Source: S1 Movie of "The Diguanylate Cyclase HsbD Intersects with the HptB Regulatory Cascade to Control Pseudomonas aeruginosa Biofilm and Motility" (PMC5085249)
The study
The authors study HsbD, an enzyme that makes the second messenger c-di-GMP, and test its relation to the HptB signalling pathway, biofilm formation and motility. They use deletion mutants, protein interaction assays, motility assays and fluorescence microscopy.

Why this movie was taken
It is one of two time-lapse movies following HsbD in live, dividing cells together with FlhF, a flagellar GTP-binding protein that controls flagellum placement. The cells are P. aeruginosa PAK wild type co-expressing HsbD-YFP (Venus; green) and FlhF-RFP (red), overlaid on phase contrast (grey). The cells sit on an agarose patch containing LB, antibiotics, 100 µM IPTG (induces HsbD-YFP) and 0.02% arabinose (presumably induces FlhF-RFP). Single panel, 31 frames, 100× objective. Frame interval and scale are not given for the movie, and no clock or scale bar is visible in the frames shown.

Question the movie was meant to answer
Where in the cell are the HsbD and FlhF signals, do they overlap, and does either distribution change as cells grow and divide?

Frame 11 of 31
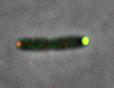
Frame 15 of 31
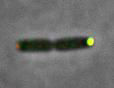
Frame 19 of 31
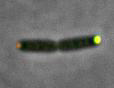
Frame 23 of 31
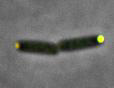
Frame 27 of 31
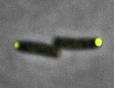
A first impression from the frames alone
The pole that loses HsbD stays nearly fixed in place from about the time of the loss, and its daughter pivots about it. In frames 1-8 the whole rod makes several small jumps along its axis and both poles move. From about frame 9 the HsbD-poor pole hardly moves along the axis, and from about frame 16 it is nearly still in both directions. Elongation then pushes almost entirely the opposite pole outward. After separation this daughter tilts with its old pole still in place while the sister swings and slides. Inference: this pole may be stuck to the agarose, through pili, flagellum, matrix or surface protein, and sticking may coincide with the switch to HsbD-poor, FlhF-only composition. The notes explained the late slide but not this asymmetric immobility. The pole stays fixed after HsbD returns, so HsbD loss could mark the onset of sticking but is not needed to maintain it.

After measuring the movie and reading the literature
One cell end stays anchored during growth
In each of two filmed bacteria one end stayed almost fixed while the cell grew, but in one cell it was the end losing the HsbD protein and in the other the end keeping it, so these movies do not tie the anchoring to HsbD loss.

What could not be tested comes first. There are two cells, no adhesion mutants, no beads and no lineage. Why an end is held is therefore inferred, and the proposed link to HsbD came out against in the only other movie.

A rod growing freely should lengthen equally in both directions. If one end is held, only the other advances. The first reader saw this in S1 and proposed that the held end is the one that has just lost HsbD.

The movement is real. After drift correction, the S1 rod makes axial jumps of up to 12 pixels in frames 1-9, then stops. From frame 9 to 22 its HsbD-losing end advances 1.3 pixels and the other end 18.0. Phase-contrast contours alone give the same result. After separation, the held pole moves 1.5 pixels while its cell tilts by about 7 degrees. It is not perfectly fixed: it shifts about 3 pixels by frame 31, and 4.8 at the loosest contour threshold. Both halves of the rod lengthen, so this is not growth at one pole.

It is not camera drift. The two movies share slow drift (correlation 0.99, though single y steps agree weakly), but the S2 cell does not jump.

One end is held in 2 of 2 cells; it is the HsbD-losing end in 1 of 2. In S2 the pole that has lost HsbD by about frame 9 then travels 30 pixels, while the HsbD-retaining pole moves 1.1. That retaining pole later loses about half its signal, yet it was already held while its signal was at its highest. In S1, HsbD starts to fall before the last large jumps, and jumping hides when holding began.

The nearest paper I opened reports one-sided movement of isolated E. coli and P. aeruginosa under agarose, explained by uneven polar adhesion. Its old-pole rule, tested in E. coli, would fit S2. If HsbD leaves the newer pole, as the source paper states, S1 does not fit. One exception with inferred pole age is an anecdote, and uneven confinement by the pad remains possible.

The source paper shows the S1 cell in Fig 9C but discusses only protein position. Figs 8, 10, 11 and S6 add nothing on pole movement; S9 Fig could not be opened. The observation stands for this cell, the HsbD interpretation is not supported, and the mechanical phenomenon is already in print.

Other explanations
The first two alternatives and the leading account's 90% are meant to sum to about 100; the sub-causes sit inside the leading account.
1. HsbD loss makes that pole stick: about 4%. For: arrest and loss overlap at frames 8-10 in 1 of 1 jumping cell. Against: S2 (0 of 1); loss begins before the last large jumps. The source paper also says the hptB hsbD double mutant lacks surface pili, which does not favour more pilus sticking when HsbD is absent.
2. Arrest and HsbD loss share a cell-cycle cause: about 4%. S2 did not jump, so this is untested.
3. Drift, crop or registration artefact: about 1%. Background steps are at most about 1 px/frame and jumps are not shared with S2.
4. Growth at one pole only: about 1%. Now tested: in S1 both halves lengthen while the rod constricts, 0.72 and 0.79 px/frame (frames 13-22); in S2 0.52 and 0.79, less even.
Within the 90%: adhesin or appendage about 65%; pad unevenness, drying or settling about 25%, not separable here.

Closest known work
PMC5856753 (opened) is nearest: isolated growing rods between glass and agarose shift their centre because adhesion is polar, in E. coli (N=146) and P. aeruginosa PA14 (N=111), with the same trend of reduction in cupA1; E. coli daughters reposition quickly after septation. Same: one-sided movement, repositioning daughters. Differs: no HsbD or FlhF; the sign (old pole) was tested in E. coli. Left as new: only that 1 of 2 PAK cells seems to be held at its newer pole, which is anecdotal.
PMC3861689 (opened): c-di-GMP differs between P. aeruginosa daughters, lower in the one inheriting the flagellum; no pole anchoring in the passages read.
PMC7033161 (abstract only): polar diguanylate cyclase DgcP binds FimV; no anchoring in the abstract.

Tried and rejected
Stage drift and cropping to the cell: rejected by background tracking and S2. Linking low HsbD to the fixed pole: rejected by S2. Tracking bias from the changing fluorescent spot: rejected by phase-only contours at three thresholds. Growth at one pole: rejected by half-cell lengths. Timing the start of holding in S1 from asymmetry before frame 9: uninformative, resampling range -0.86 to 1.73. Searches for a link between HsbD or c-di-GMP and a stationary pole found none in titles and abstracts returned.

